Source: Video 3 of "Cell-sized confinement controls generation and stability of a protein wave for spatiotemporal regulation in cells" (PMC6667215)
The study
The authors enclose purified E. coli Min proteins, which help place the division site in the bacterium, in water-in-oil microdroplets covered with E. coli polar lipid extract. They test how full confinement in a small space affects the proteins' behaviour, compared with flat open membranes. There are no living cells in the droplets.

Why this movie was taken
It is one of a set in which different crowding agents are added to the same protein mix. Here the droplets contain 100 mg/mL BSA (a protein crowder), with MinD, MinE (about 1 µM each) and 2.5 mM ATP. Green is sfGFP-MinD and red is MinE-mCherry; overlap looks yellow to orange. It is a single two-colour fluorescence view of several droplets. The printed clock runs from 00:00 to 25:00, most likely minutes:seconds, so about 10 s between distinct frames. The length of the scale bar is not stated for the movie.

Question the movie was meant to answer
With BSA present, how are MinD and MinE distributed between the membrane and the interior of each droplet, and does this change over time?

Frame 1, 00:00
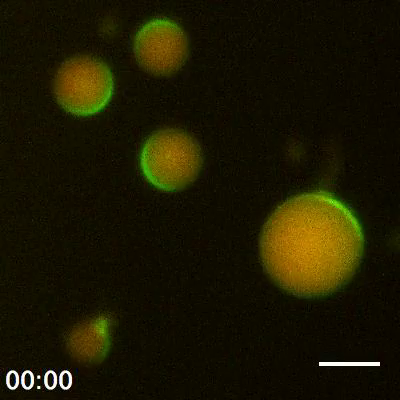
Each droplet is a closed reaction chamber in which a lipid monolayer surrounds a small, fixed pool of MinD and MinE. From other work, ATP-bound MinD dimerises and inserts its amphipathic helix into the membrane, where it recruits more MinD. MinE binds this MinD and stimulates ATP hydrolysis, releasing MinD to the interior to swap ADP for ATP and rebind. This cycle can generate travelling or pole-to-pole waves, which in E. coli keep the division site at mid-cell. The experiment asks whether BSA, which crowds the interior and may also coat lipid and limit nonspecific MinE adsorption, lets the proteins pattern under full confinement.

The system has already broken symmetry at the start of the clock. MinD is concentrated in a membrane crescent on one side of each clearly focused droplet, while the opposite membrane carries little. MinE is mostly in the interior, mixed with unbound MinD, but a weaker MinE excess also lies along the crescents, clearest in the large droplet, as expected if MinE binds membrane-held MinD. The crescents face different directions in different droplets, arguing against a shared external gradient and for each droplet polarising independently. The large droplet's crescent covers a smaller fraction of its circumference. One frame cannot tell a moving wave from a fixed cap.

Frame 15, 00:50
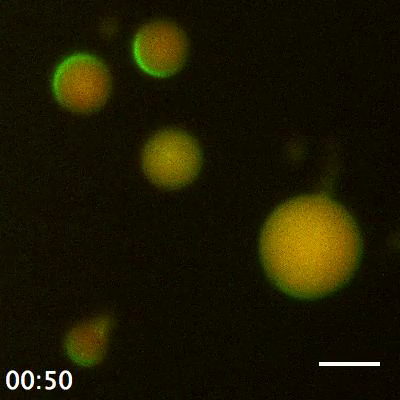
The MinD crescents are moving patterns, kept going by ATP, rather than fixed caps, and the droplets run in two modes. In the upper-left droplet MinD oscillates pole to pole: its cap shrinks, the membrane is almost bare by 00:30 while the interior gains MinD signal, and a new cap assembles on the opposite side by 00:40–00:50. The middle droplet has reached the same released state at 00:50; while its cap lost MinD from 00:10 to 00:40, membrane MinE there rose slightly, fitting MinE as the releasing partner. New caps probably form opposite the old because residual MinE there is lowest.

The large droplet loses its crescent from the focal plane within 10 s, but its interior MinD stays richer on that side at first and shifts across to the far side by 00:50, when faint MinD returns there. This probably is bound MinD moving over membrane above or below the focal plane, though delayed mixing is possible.

In the top droplet, and apparently the small one at the bottom, the crescent travels around the membrane without emptying it, in opposite directions. This suggests MinD binds at the front while MinE-stimulated hydrolysis releases it at the rear. Differing phases support independent droplets.

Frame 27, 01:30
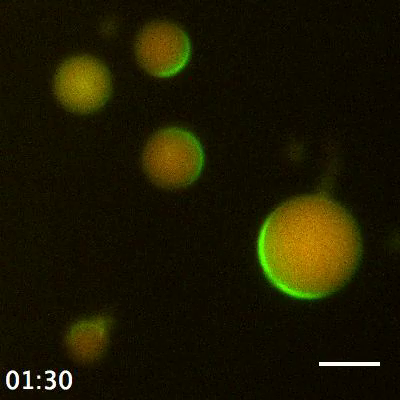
MinD is alternating between membrane and interior in the oscillating droplets, and the exchange is visible from both sides. In the large droplet, the faint MinD seen at 00:50 strengthens in place into a bright cap by 01:30 while the interior loses MinD relative to MinE. Growth without sliding suggests bound MinD cooperatively recruiting more from the interior. The middle droplet builds its cap mostly within 20 s. The large droplet's cap is still brightening at 40 s, perhaps because it has more interior MinD per membrane area to draw on.

The upper-left droplet runs the reverse step: its cap fades steadily from 00:50, and by 01:30 MinD is back inside. MinE in that membrane cap does the opposite, roughly doubling by 01:20 as MinD falls, so MinE accumulates before release; this is the order expected if bound MinE drives hydrolysis. The previous release was at 00:30, giving a half-cycle of about 60 s, so one full oscillation probably takes about 2 min.

In the top droplet the crescent travels just over a quarter turn without emptying the membrane, and the small droplet's fainter crescent moves about a third of a turn the opposite way, supporting two distinct modes.

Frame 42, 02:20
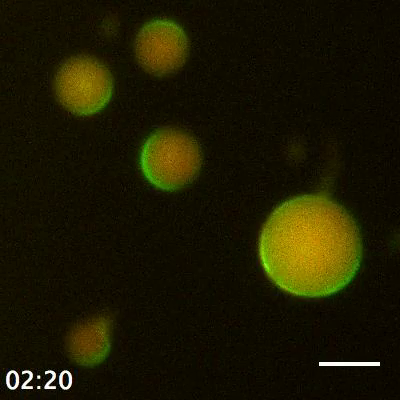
The oscillating droplets complete another half-cycle, and cycle time now appears to differ with droplet size. The middle droplet shows the full exchange: its MinD cap weakens by 01:40, the membrane is nearly bare by 02:00 while the interior gains MinD, and a new cap nucleates on the opposite side at 02:10, draining the interior by 02:20. Its last release was at 00:50, so a half-cycle takes about 65–70 s. The upper-left droplet rebuilds its cap within 20 s and is releasing it again by 02:20.

The large droplet holds its cap until about 02:00, then sheds most of it in 20 s, a little over 2 min after its crescent vanished at 00:10. MinD is already binding the far lower membrane before the old cap has gone. MinE on the old cap keeps rising as MinD plateaus and is still near its maximum at 02:20, when two-thirds of the MinD has left. The remnant therefore looks MinE-tinged because its MinE-to-MinD ratio has climbed, consistent with MinE accumulating until hydrolysis outruns recruitment.

The top droplet's crescent travels roughly a third of a turn and the small droplet's about two-fifths, oppositely, so both modes persist.

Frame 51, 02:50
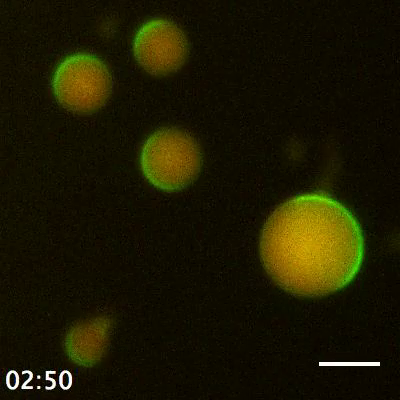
The upper-left droplet completes another MinD cycle on schedule, while the large droplet now shows a less clean handover. In the upper-left droplet the last cap is gone by 02:30, leaving MinD spread through the interior. A new cap appears on the opposite side by 02:40, and the interior is depleted of MinD by 02:50. Releases at about 00:30, 01:30 and 02:30 support a full period near 2 min.

The large droplet never fully empties its membrane. MinD leaves the left and then the bottom, while the bound zone shifts to the lower right and extends along the right side to the top, ending as a sharp-edged arc. The lower-membrane binding noted at 02:20 was therefore a transitional state, and this droplet mixes pole switching with lateral travel. Probably MinE clears the trailing side while MinD recruits ahead.

The middle droplet holds its cap, which starts to weaken by 02:50. The top and small droplets' crescents keep circling in opposite directions.

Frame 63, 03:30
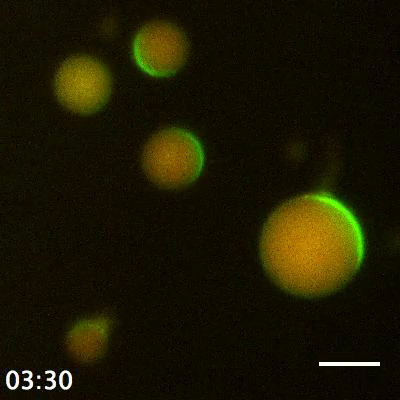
The large droplet has stopped relocating its MinD and is now concentrating it. From 02:50 to 03:30 the arc retracts at both ends, more from the lower end, while its upper-right centre brightens and the interior loses MinD relative to MinE. Recruitment therefore still outpaces release overall. MinE-stimulated hydrolysis probably wins at the edges, where bound MinD is sparser, and freed MinD could rebind at the dense centre. Because the leading edge does not advance, the lateral travel noted at 02:50 was a brief adjustment rather than sustained circling.

The middle droplet releases its cap by 03:10, then nucleates a new one on the opposite side by 03:20, draining interior MinD by 03:30. Releases near 00:50, 01:55 and 03:10 give a full period of roughly 2 min 20 s. The upper-left droplet empties its membrane again at 03:30, holding its 60 s half-cycle, so the two similar-sized droplets drift in relative phase, as uncoupled oscillators would.

MinD in the top droplet moves about another quarter turn, and the small droplet's crescent still circles oppositely.

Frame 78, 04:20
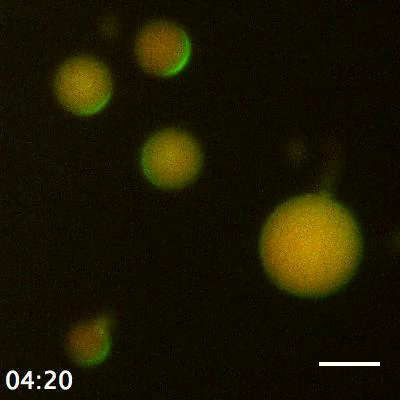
The large droplet has tipped from concentrating MinD to releasing it, and this time its membrane in the focal plane empties. Its cap keeps retracting from both ends through 03:50, dims to an upper-right remnant by 04:00 and is gone by 04:10, as the interior gains MinD. Probably MinE became dense enough relative to the shrinking MinD patch that hydrolysis outran recruitment there. The interior remains poorer in MinD on the far left, with the richer zone reaching from the old cap toward the centre, as after the same side was lost at 00:10. Either released protein is still spreading across this larger volume, or bound MinD is leaving the focal plane along the curved membrane above or below it. No clear new cap has formed by 04:20. With nearly 2 min since its last major release, this droplet remains the slowest.

The middle droplet releases by 04:10 and starts binding MinD weakly on the opposite side at 04:20, again about 65 s after its last release. The upper-left droplet rebuilt its cap by 03:40 and is now shedding it. The top droplet's MinD crescent circles about a third of a turn and the small droplet's about two-fifths, oppositely, without emptying the membrane.

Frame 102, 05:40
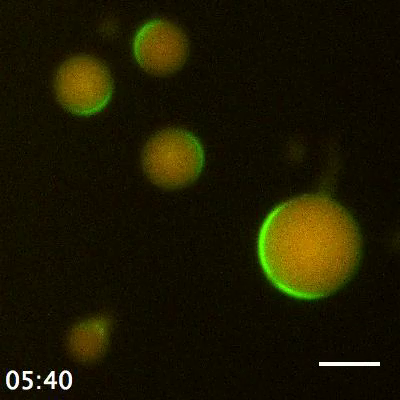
The large droplet repeats what it did after losing its right-hand crescent at 00:10: the focal-plane membrane stays almost bare from about 04:10, then a faint MinD band appears around 05:00 on the opposite side and grows into a strong arc over the left and lower membrane by 05:40. The interval is not idle. A MinD-rich zone crosses the interior continuously from the release side to the new site, leaving the right side poorer in MinD before any cap is visible. Free protein should mix faster than this, so bound MinD is probably travelling over the membrane above or below the focal plane, as a wave circling a tilted axis would. The smaller oscillators differ: their interior brightens evenly along the cap-to-cap line and a new cap appears within 10–20 s, as expected for true release and rebinding. Once MinD reaches the left membrane, its rapid growth fits cooperative recruitment from the interior.

The upper-left droplet passes through two opposite caps, holding its roughly 60 s half-cycle, while the middle one releases at 05:20, about 70 s after its last release, and rebinds opposite. The top droplet's crescent travels about half a turn, dimming midway before recovering. The small droplet's goes about two-thirds of a turn, in the opposite direction.

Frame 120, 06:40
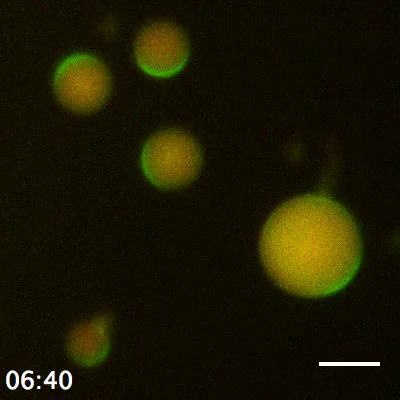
The large droplet goes from its strongest MinD binding to rapid release, but this time the next cap forms before the focal-plane membrane empties. The left-hand cap stays bright until about 06:10, with its lower end extending along the bottom, and membrane MinE climbs there throughout, peaking at about 06:10. MinD then falls by more than four-fifths by 06:40 as the interior gains it, so the cap collapses just after its MinE is highest. What remains bound shifts to the lower right by 06:40, next to the old cap rather than directly opposite. Probably MinE-stimulated hydrolysis clears the older region while MinD keeps binding at the advancing lower end. Leaving the left side through the lower right repeats 02:20–02:50, whereas the right side was left with a bare interval at 00:10 and 04:10, so the two halves of this droplet's cycle differ.

The upper-left and middle droplets both empty by 06:30 and rebuild opposite caps at 06:40. This near-synchrony probably reflects the faster upper-left oscillator lapping the slower one by a half-cycle, since their intervals differ (about 60 versus 67 s on average).

MinD in the top and small droplets continues circling in opposite directions, by about a third of a turn or slightly more.

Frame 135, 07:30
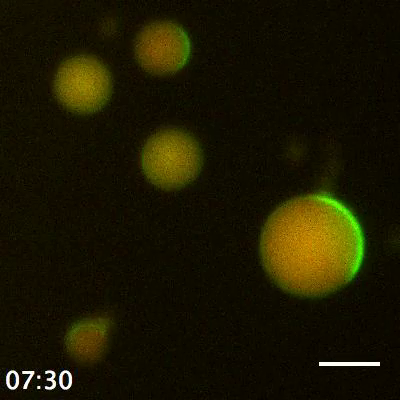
The large droplet completes its handover: MinD now forms a strong cap roughly opposite the left-hand one it lost by 06:40. By 07:00 the bound zone reaches from the lower right to the top. Its lower end then retracts while the upper-right membrane brightens through 07:30 and the interior loses MinD relative to MinE. Release at the trailing edge probably feeds MinD back to the dense region, where bound MinD recruits more. This closely repeats the sequence around 02:50–03:30, so the route through the lower right recurs rather than being a one-off adjustment. A stable bias in this droplet, such as its shape, its lipid supply or a fixed axis around which the wave circles, might favour it, but two passes cannot establish that.

The upper-left and middle droplets fill their caps by about 06:50. The upper-left one empties at 07:30, 60 s after its last release, and the middle one about 10 s later, after about 68 s. Their brief coincidence at 06:30 is therefore already slipping, as expected for uncoupled clocks of different period.

MinD in the top droplet circles another quarter turn, while the small droplet's crescent moves nearly half a turn in the opposite direction.

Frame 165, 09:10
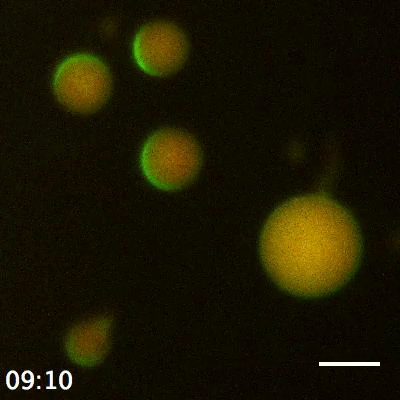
The large droplet passes its MinD from right to left out of the focal plane. The upper-right cap retracts from both ends by 08:00 and is gone by 08:20, leaving interior MinD richer beside the release site. That rich zone then moves through the centre at about 09:00 and onto the left half by 09:10, with the right half now poorer in MinD, although the focal-plane membrane is bare almost all round. A zone that crosses as a moving front, rather than fading evenly, is hard to explain by mixing alone. Bound MinD is probably crossing the membrane above or below the plane. Right-side caps also vanished at about 00:10 and 04:10, each followed by the same bare interval, so this droplet repeats an asymmetric sequence of roughly 4 min, consistent with a wave circling a tilted axis.

The near-synchrony of the similar-sized oscillators breaks further. The upper-left droplet empties at 08:30, the middle one some 15 s later. This drift argues against coupling.

The top droplet's MinD crescent travels slightly over half a turn, and the small droplet's about two-thirds of a turn oppositely, so release and rebinding remain continuous there.

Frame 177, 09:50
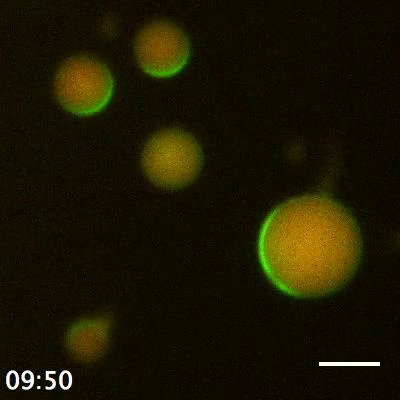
The large droplet brings its MinD back to the left membrane, supporting the asymmetric cycle of about 4 min proposed at 09:10. The focal-plane membrane still shows little MinD at 09:20, but the MinD-rich zone already fills the left half of the interior and keeps closing on that side. A faint left-hand band appears by 09:30 and brightens in place into a strong arc reaching the lower left by 09:50, while the interior loses MinD relative to MinE. The same cap was strong at 05:40, about 250 s earlier. Arrival of the zone before the band fits a wave coming round from outside the plane; rapid brightening afterwards fits cooperative recruitment.

The upper-left droplet empties by 09:30, 60 s after its last release, and builds an opposite cap by 09:40. The middle droplet sheds its cap at 09:40 and empties by 09:50, about 67 s after its last release, so its lag behind the upper-left one keeps growing, now to about 20 s.

The top droplet's MinD crescent travels about a quarter turn, and the small droplet's about a third of a turn in the opposite direction.

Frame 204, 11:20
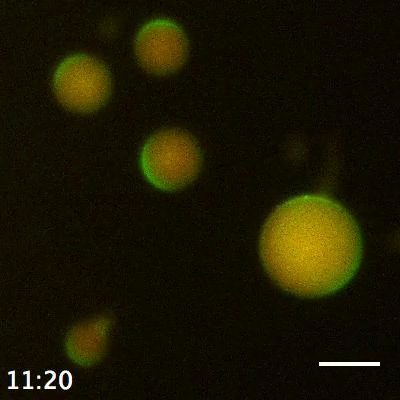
The large droplet turns over its left MinD cap and begins rebinding without a bare interval, supporting the asymmetric cycle. The cap thickens until about 10:20–10:30, dims by 10:50 and is nearly gone at 11:00, as MinD floods the interior. By 11:20 weak MinD binding marks both the lower right and the top, spreading toward the right from two ends while the left is bare. The lower-right route of the two earlier handovers is therefore still used, now joined by a comparable one over the top. Membrane MinE on the left peaks at 10:30–10:40, after MinD has reached its maximum, and outlasts it: at 11:00 most of the MinD has gone but over half of the MinE remains. This fits MinE lingering where it drives hydrolysis, and leaves the left membrane refractory as MinD binds elsewhere.

The upper-left droplet empties at 10:30 and the middle one at 11:00, 60 and 70 s after their last releases; each then builds an opposite cap. Their offset grows to about 30 s, again favouring independent clocks.

MinD in the top droplet circles about half a turn; in the small droplet it travels about 0.7 of a turn, oppositely.

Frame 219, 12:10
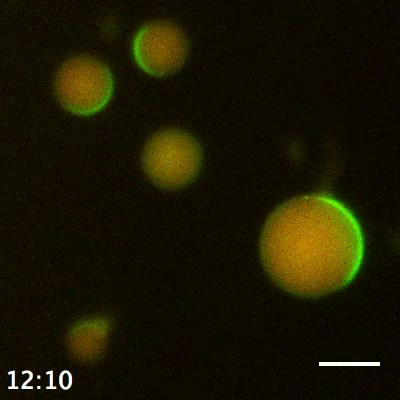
The large droplet converts its weak, broad MinD binding into a compact right-hand cap, so the switch from left to right is complete. MinD brightens along the upper right and lower right membrane from 11:30 to 12:10, the gap between its two starting zones fills, and the outer ends pull back, while the interior becomes poorer in MinD relative to MinE. Dense bound MinD is probably recruiting more, while MinE-driven release wins at the sparser edges. The interior shifts toward MinE first on the side away from the cap, as the MinD-rich zone finishes crossing to the right. Bound MinD outside the focal plane could account for this, or a real interior gradient. The right-side cap recurs about 4.5 min after the 07:30 one.

The upper-left droplet empties at 11:30 and builds an opposite cap from 11:40. The middle droplet empties by 12:10, about 68 s after its last release against about 61 s for the upper-left one, so its lag has grown to nearly 40 s.

MinD in the top droplet circles about a quarter turn, and in the small droplet about a third, oppositely.

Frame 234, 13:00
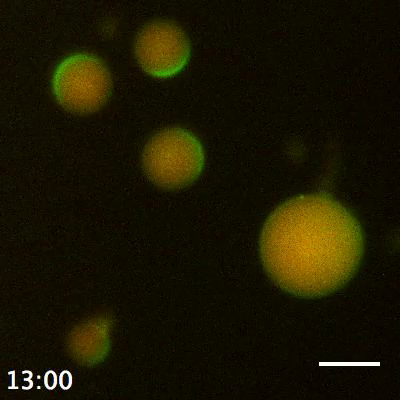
The large droplet dismantles its right-hand MinD cap from the edges inward, then loses the rest quickly. Both ends retract while the centre stays bright until about 12:30, so recruitment still seems to balance release where bound MinD is densest. The patch then shrinks and dims by 12:50 and is gone by 13:00, probably because MinE became dense enough on the remaining MinD to drive hydrolysis throughout. The interior gains MinD and looks slightly richer on the right, as if released protein has yet to mix. Right-side releases at 04:10, 08:20 and 13:00 support the recurring cycle but put it at 4–4.7 min, so it is not strictly constant. No left cap has formed yet.

The upper-left droplet empties at 12:30, 60 s after its last release, and rebuilds opposite by 12:50. The middle droplet starts binding MinD on its right by 12:20 and is already shedding it at 13:00, keeping the two out of step.

The top and small droplets' crescents circle about a quarter turn or slightly more, oppositely.

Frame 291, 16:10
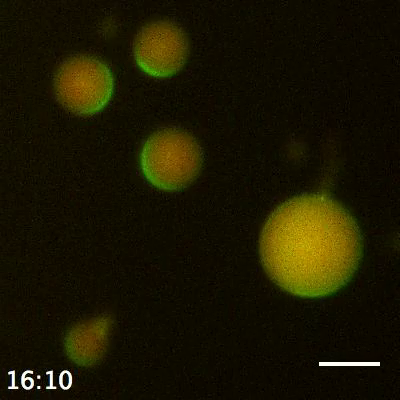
The large droplet repeats the left half of its asymmetric cycle: after right-side release its focal-plane membrane is nearly bare through 14:00, then it binds MinD strongly on the left and releases it. During the bare interval the MinD-rich zone again crosses the interior from right to left, passing the centre near 13:40, so MinD is probably travelling over membrane outside the plane rather than waiting. A left cap appears by 14:30 and is intense at 15:00–15:30 as the interior becomes poorer in MinD relative to MinE. By 16:10 that MinD is back inside, leaving a bottom patch that moves toward the lower right, the usual start of the next handover. Left release comes nearly 5 min after the last, against about 4 min at first, so this cycle is slowing; ATP depletion is one possible cause, but untested here.

The middle and upper-left droplets, out of step at 13:00, are both emptying by 15:40, then rebuild on opposite sides from one another. Renewed near-synchrony fits independent clocks lapping again.

The top droplet's MinD crescent completes almost nine-tenths of a turn in 190 s, where it once took about 160 s for a full one. The small droplet's circles oppositely in roughly 145 s, against about 2 min at first, so both circling waves are slowing too.

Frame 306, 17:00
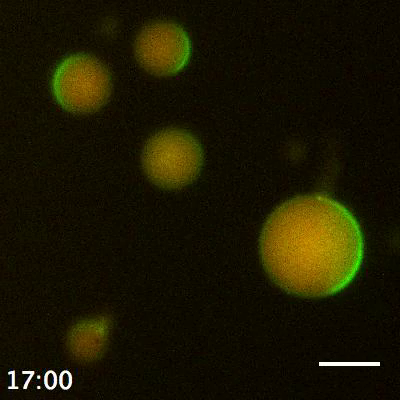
The large droplet passes its MinD from the lower membrane to the right-hand side, so the bottom patch at 16:10 becomes the start of the next cap. The bound zone shifts to the lower right by 16:30, spreads up the right side to the top by 16:40 and brightens there through 17:00, while its bottom end clears. Probably MinE-stimulated hydrolysis strips the trailing end as MinD recruits ahead. The lower-right route of 02:50 and 06:40–07:30 therefore recurs, again without emptying the membrane. The interior becomes poorer in MinD relative to MinE, first on the left, away from the cap.

The upper-left droplet empties at 16:40 and builds an opposite cap within 20 s; the middle one empties at 16:50 and remains nearly bare. The upper-left half-cycle is about 61 s, close to its starting value, but the middle one now takes about 73 s against 67 s earlier, so the middle oscillator is slowing sooner. The middle droplet's caps are also dimmer than at the start.

MinD circles over a quarter turn in the top droplet and about a third, oppositely, in the small one.

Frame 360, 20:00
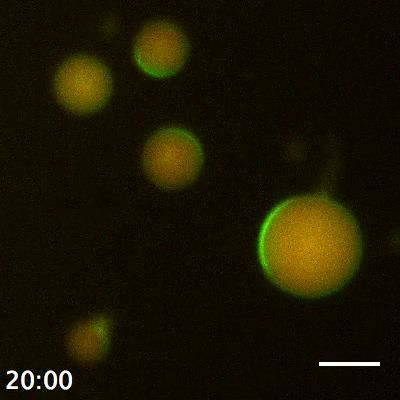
Every droplet keeps cycling MinD, but the slowing suspected at 16:10 and 17:00 now looks general. In the large droplet, the right-hand MinD cap compacts and peaks by 17:30–17:50, is nearly gone by 18:00, and leaves the focal-plane membrane almost bare through 19:30. The MinD-rich zone meanwhile crosses the interior from right to left, passing the centre near 18:55, and a strong left cap forms by 20:00. The sequence fits the asymmetric cycle, but right-side releases now lie about 5 min apart, against roughly 4 min initially.

The top droplet's MinD crescent covers about two-thirds of a turn in 180 s, where it once completed a circuit in about 160 s, and the small droplet's needs nearly 160 s rather than about 120 s. The upper-left and middle oscillators take roughly 61–68 and 70–75 s per half-cycle and are out of step again. The middle droplet's right-hand cap at 19:50 is only about half as bright as earlier, while its left cap is less affected.

ATP depletion now seems a weaker explanation: roughly one ATP per MinD per release would use little of 2.5 mM, and in similar droplets with BSA Min waves have been followed for over 10 h (PMC13116265). Gradual protein inactivation or adsorption is possible, but untested.

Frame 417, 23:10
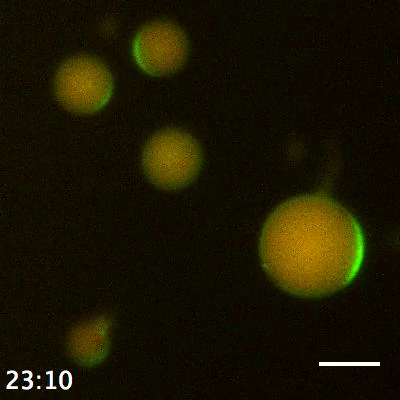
The large droplet completes another left-to-right handover through the lower right, and its cycle remains slow. Its left MinD cap peaks near 20:30 and is gone by 21:30, with membrane MinE again peaking slightly later. MinD then binds from the bottom to the lower right at 22:00, spreads up the right side by 22:30 and compacts into a dense cap by 23:10. Successive left-side releases lie about 4.2, 4.5, 4.8 and 5.3 min apart. Interior MinD is richer on the release side at 21:30, then toward the new binding site at 22:00, fitting bound MinD that crosses partly outside the focal plane.

The general slowing proposed at 20:00 holds. The top droplet's MinD crescent covers about five-sixths of a turn in 190 s, so a circuit now takes well over 200 s against 160 s at first, and the small droplet's opposite wave takes about 150 s against 120 s. Upper-left half-cycles are about 70 s, up from 60, and the middle droplet's about 80 s, up from 67. A shared cause is therefore likely, acting more strongly in some droplets. The middle droplet also becomes lopsided: its right-hand cap at 22:40 reaches only about a third of its early brightness while the left cap stays strong.

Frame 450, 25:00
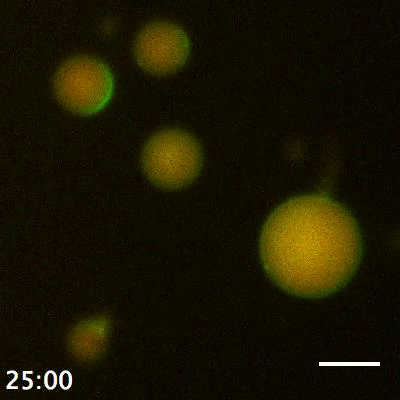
The large droplet releases its right-hand MinD cap and starts its usual out-of-plane crossing, still cycling after 25 min. The cap shrinks to a small remnant by 23:30 and is essentially gone by 24:00, with MinD richer in the right interior. That richer zone passes the centre near 24:40, and by 25:00 the right interior is poorer in MinD than the left. The same reversal preceded the left cap at 09:10, but no cap is visible yet. Right-side releases near 00:10, 04:00, 08:20, 13:00, 18:00 and 23:30 are spaced by about 3.8, 4.3, 4.7, 5 and 5.5 min, so this droplet has slowed progressively.

The other droplets have slowed as well. The upper-left droplet keeps a half-cycle of about 70 s, while the middle one takes about 90 s. The middle droplet builds a normal left cap at 24:00 but shows almost no right-hand MinD after releasing it, so its alternation is becoming one-sided. MinD in the top and small droplets still circles oppositely, by about half a turn or slightly more; the top crescent dims at the end on the side where it dimmed in earlier turns. MinE remains mainly interior but continues to collect weakly on each MinD cap shortly before release. The movie does not identify what slows the cycles.

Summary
MinD and MinE run an ATP-driven cycle between a lipid monolayer and the droplet interior. From other work, MinD-ATP binds membrane cooperatively and MinE-stimulated hydrolysis releases it. MinD was already polarised at 00:00, and patterns persisted for 25 minutes. In the upper-left and middle droplets, MinD caps switched between opposite sides, the membrane almost emptying between them (upper-left at 03:30) while the interior brightened evenly. In the top and small droplets, MinD crescents circled in opposite directions without emptying the membrane. The large droplet alternated left and right caps; between right and left caps (09:10, 25:00) a MinD-rich zone crossed its interior, so MinD was probably travelling over membrane outside the focal plane, as a tilted circling wave. MinE collected weakly on each cap and peaked after MinD, just before release. All five cycles slowed: half-cycles from about 60 to 70 s (upper-left) and 67 to 80–90 s (middle), turns from about 160 to 240 s (top) and 120 to 150 s (small), and the large droplet's full cycle from about 4 to 5.5 minutes. Drifting phases suggest that each droplet is an independent oscillator.

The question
The movie answers clearly for MinD and largely for MinE. With BSA present, MinD repeatedly shifts between a one-sided membrane cap and the interior. At 03:30 the large and middle droplets hold caps and MinD-poorer interiors, while the upper-left droplet holds MinD inside. Crescents at different positions in the top droplet (00:00, 03:30, 13:00) show the circling mode. MinE is mainly interior, but a weaker part joins the same membrane zones; its ratio to MinD rises as a cap ages (large droplet, 02:20). Patterning persists throughout, while cycles lengthen and caps dim. Without a BSA-free control here, the movie cannot show that BSA causes this distribution.

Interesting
First, similar-sized droplets sustain different modes, switching or circling. In droplets tracked without tagging MinD or MinE, more MinE favoured switching and more MinD favoured circling (PMC9177070), so small differences in protein activity could matter here. I am confident of the difference, not its cause. Three-dimensional imaging with per-droplet concentrations would test it, and would show whether the large droplet's wave really circles out of plane.

Second, MinE lags MinD on the membrane in every droplet. Because MinE can rise while MinD falls, channel bleed-through is unlikely. This is direct, though weak-signal, support for MinE accumulating until it triggers release. Separate-channel, faster imaging would give the delay precisely.

Third, every droplet slows, which suggests a shared cause, but by different amounts; the middle droplet's right-hand cap also nearly disappears by 25:00. Total MinD and MinE fluorescence fall by only about 6–12%, from bleaching or protein loss. ATP depletion is unlikely, since comparable droplets patterned for over 10 h (PMC13116265). Light damage, inactivation or adsorption remain speculative; varied light dose could separate them.

